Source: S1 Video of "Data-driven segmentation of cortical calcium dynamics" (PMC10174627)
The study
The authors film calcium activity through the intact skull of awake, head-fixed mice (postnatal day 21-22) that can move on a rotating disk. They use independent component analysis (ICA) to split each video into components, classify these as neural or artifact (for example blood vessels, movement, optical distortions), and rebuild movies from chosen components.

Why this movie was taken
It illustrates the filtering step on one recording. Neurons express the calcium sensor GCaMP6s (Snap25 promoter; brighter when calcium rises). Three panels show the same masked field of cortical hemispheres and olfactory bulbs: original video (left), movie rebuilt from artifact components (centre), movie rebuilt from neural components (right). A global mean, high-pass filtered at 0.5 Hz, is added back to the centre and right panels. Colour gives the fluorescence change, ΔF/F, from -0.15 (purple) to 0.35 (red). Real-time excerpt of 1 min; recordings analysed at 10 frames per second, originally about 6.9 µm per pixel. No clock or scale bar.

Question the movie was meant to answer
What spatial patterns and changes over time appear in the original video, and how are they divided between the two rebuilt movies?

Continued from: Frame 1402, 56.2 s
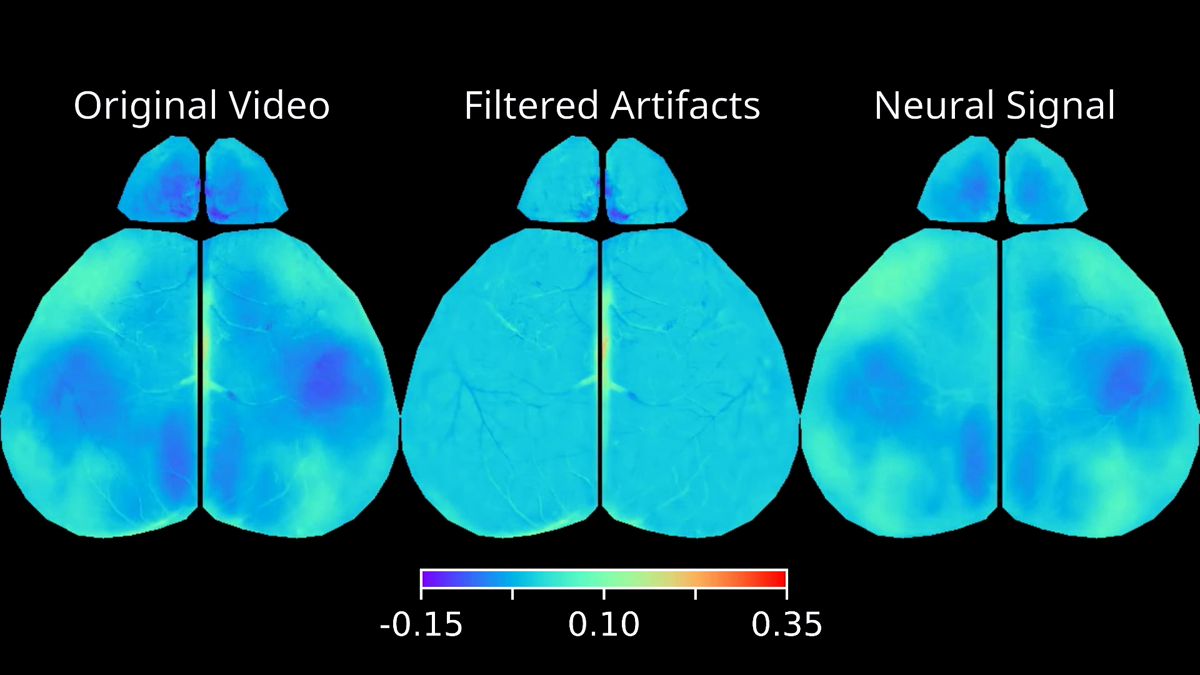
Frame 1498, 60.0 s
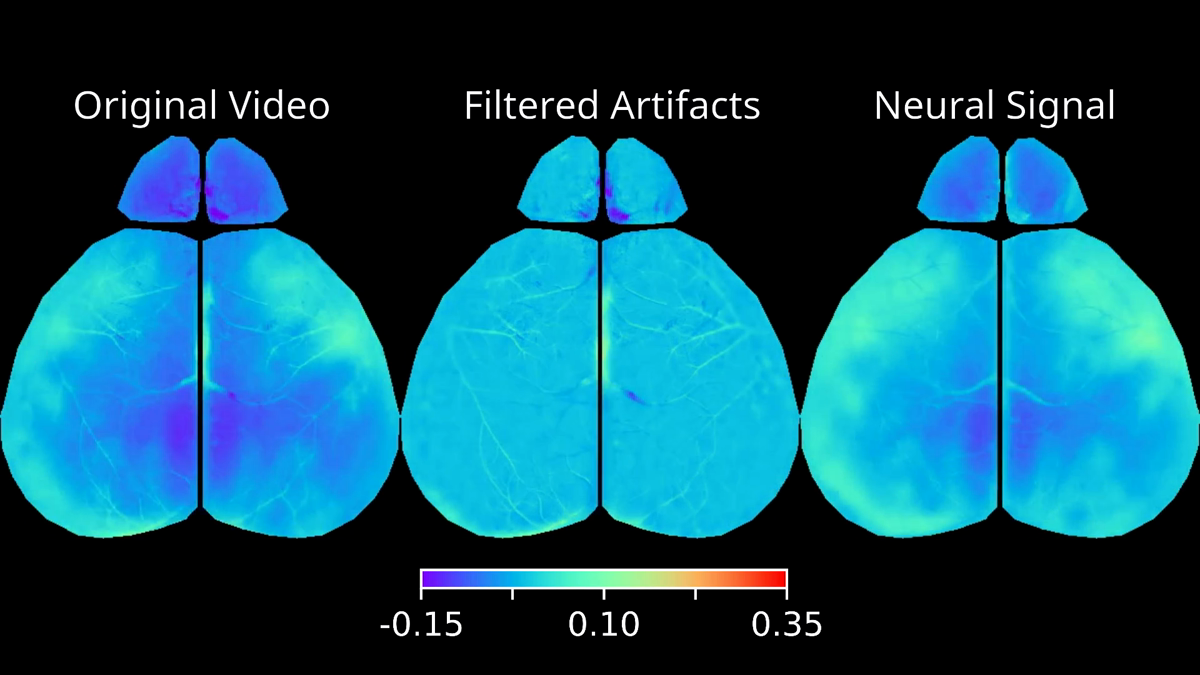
Cortical activity swings from back to medial and then forward, so the recording ends with networks still alternating. At 56.6–56.8 s frontal and lateral cortex plunges, to near -0.15 at its lowest, on both sides, while probable visual cortex stays near baseline, higher in one hemisphere. A one-sided far-lateral focus follows at 57.4 s. By 58.7 s medial and central cortex has risen with compact paired foci, probably trunk sensorimotor or parietal, while visual and frontolateral areas are low. The medial rise reaches frontomedial cortex by 59.0 s. By 60.0 s probable retrosplenial cortex is deeply low and frontolateral cortex raised. Shifting thalamic or arousal drive could produce these reversals.

The neural rebuild keeps them. Its crossing vessel is dark in the medial high and bright in the final low, while the artifact rebuild keeps the bright medial stub and dark outer part left by the large activation. Lateral branches in the original outshine active cortex at 58.7 s and swing more than the cortex beside them, so vessels are adding signal of their own rather than merely hiding neural light. Their change from dark to bright within about two seconds is quick for slow dilation; movement or faster blood changes remain possible.

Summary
Neuronal firing admits calcium, so GCaMP6s maps recent activity across the cortex, while blood and movement alter the same light. Activity kept moving between networks, often in mirror-paired areas that are probably coupled by callosal links and shared thalamic or arousal input. Frontolateral cortex led at 0 s, and four compact centromedial and posterior foci were raised at 3–6 s. After quiet spells near 8–10 s and 12 s, front and back alternated, with sudden posterior flares at 15.4 s and, sharpest of all, in both probable visual areas at 31.0 s; yet frontolateral and visual cortex rose together at 22.4 s. Probable limb/trunk sensorimotor foci strengthened by 35.0 s as the midline sinus surged. Nearly the whole cortex was active by 36 s, then wound down to a deep lull at 42.2 s. Alternation resumed, ending at 60.0 s with retrosplenial cortex low and frontolateral cortex raised. Area names are inferred from position, and behaviour is not shown. Playback is consistent with real time, yet some losses (21.4, 22.6, 31.3 s) look fast for GCaMP6s decay, so optical changes may contribute.

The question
Partly answered. The original contains broad cortical domains, compact paired foci, slow global swings, branching vessels and a fluctuating midline sinus. The neural rebuild keeps the domains and foci (0.0, 22.4, 31.0, 60.0 s), including one-sided lows (12.0 s). The artifact rebuild takes most of the vessel tree, sinus and bulb margins, most clearly at 35.0 s, and a lasting rise of the midline strip by about 0.10 after the large activation. Slow global change is absent from both because only the fast global mean was added back, so neural-panel lows are relative. Separation is incomplete: vessels remain in the neural rebuild, often with opposite sign to the artifact rebuild (15.8, 31.0, 35.0 s). The movie shows the division, but cannot independently prove which signals are neural.

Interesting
1. Paired areas differ in strength: visual dominance switched sides near 4 s and was strongly one-sided at 54.9 s. Local or sensory input may override callosal coupling. The asymmetry is clear, its cause uncertain. Test with whisker, limb and eye tracking, and callosal silencing.

2. Front and back often opposed each other (15.8, 31.0, 33.0 s), yet rose together at 22.4 s. Arousal or thalamic state may reconfigure their coupling. I am moderately confident in the pattern, less in the mechanism. Test with longer recordings, pupil and locomotion tracking, and thalamic silencing.

3. Vessels contrast oppositely in the two rebuilds, but in the original they follow the neighbouring cortex almost one for one, so ICA probably splits a shared vessel signal rather than vessels simply hiding neural light. The sinus and crossing vessel outshone cortex at 35.0 s, and after the large activation the midline strip and crossing vessel stayed altered to the end, so venous change or a small brain shift is likely. I am fairly confident that the lasting change is not neural, less sure of its cause. Test with GFP-only mice, haemoglobin reflectance imaging and motion tracking.

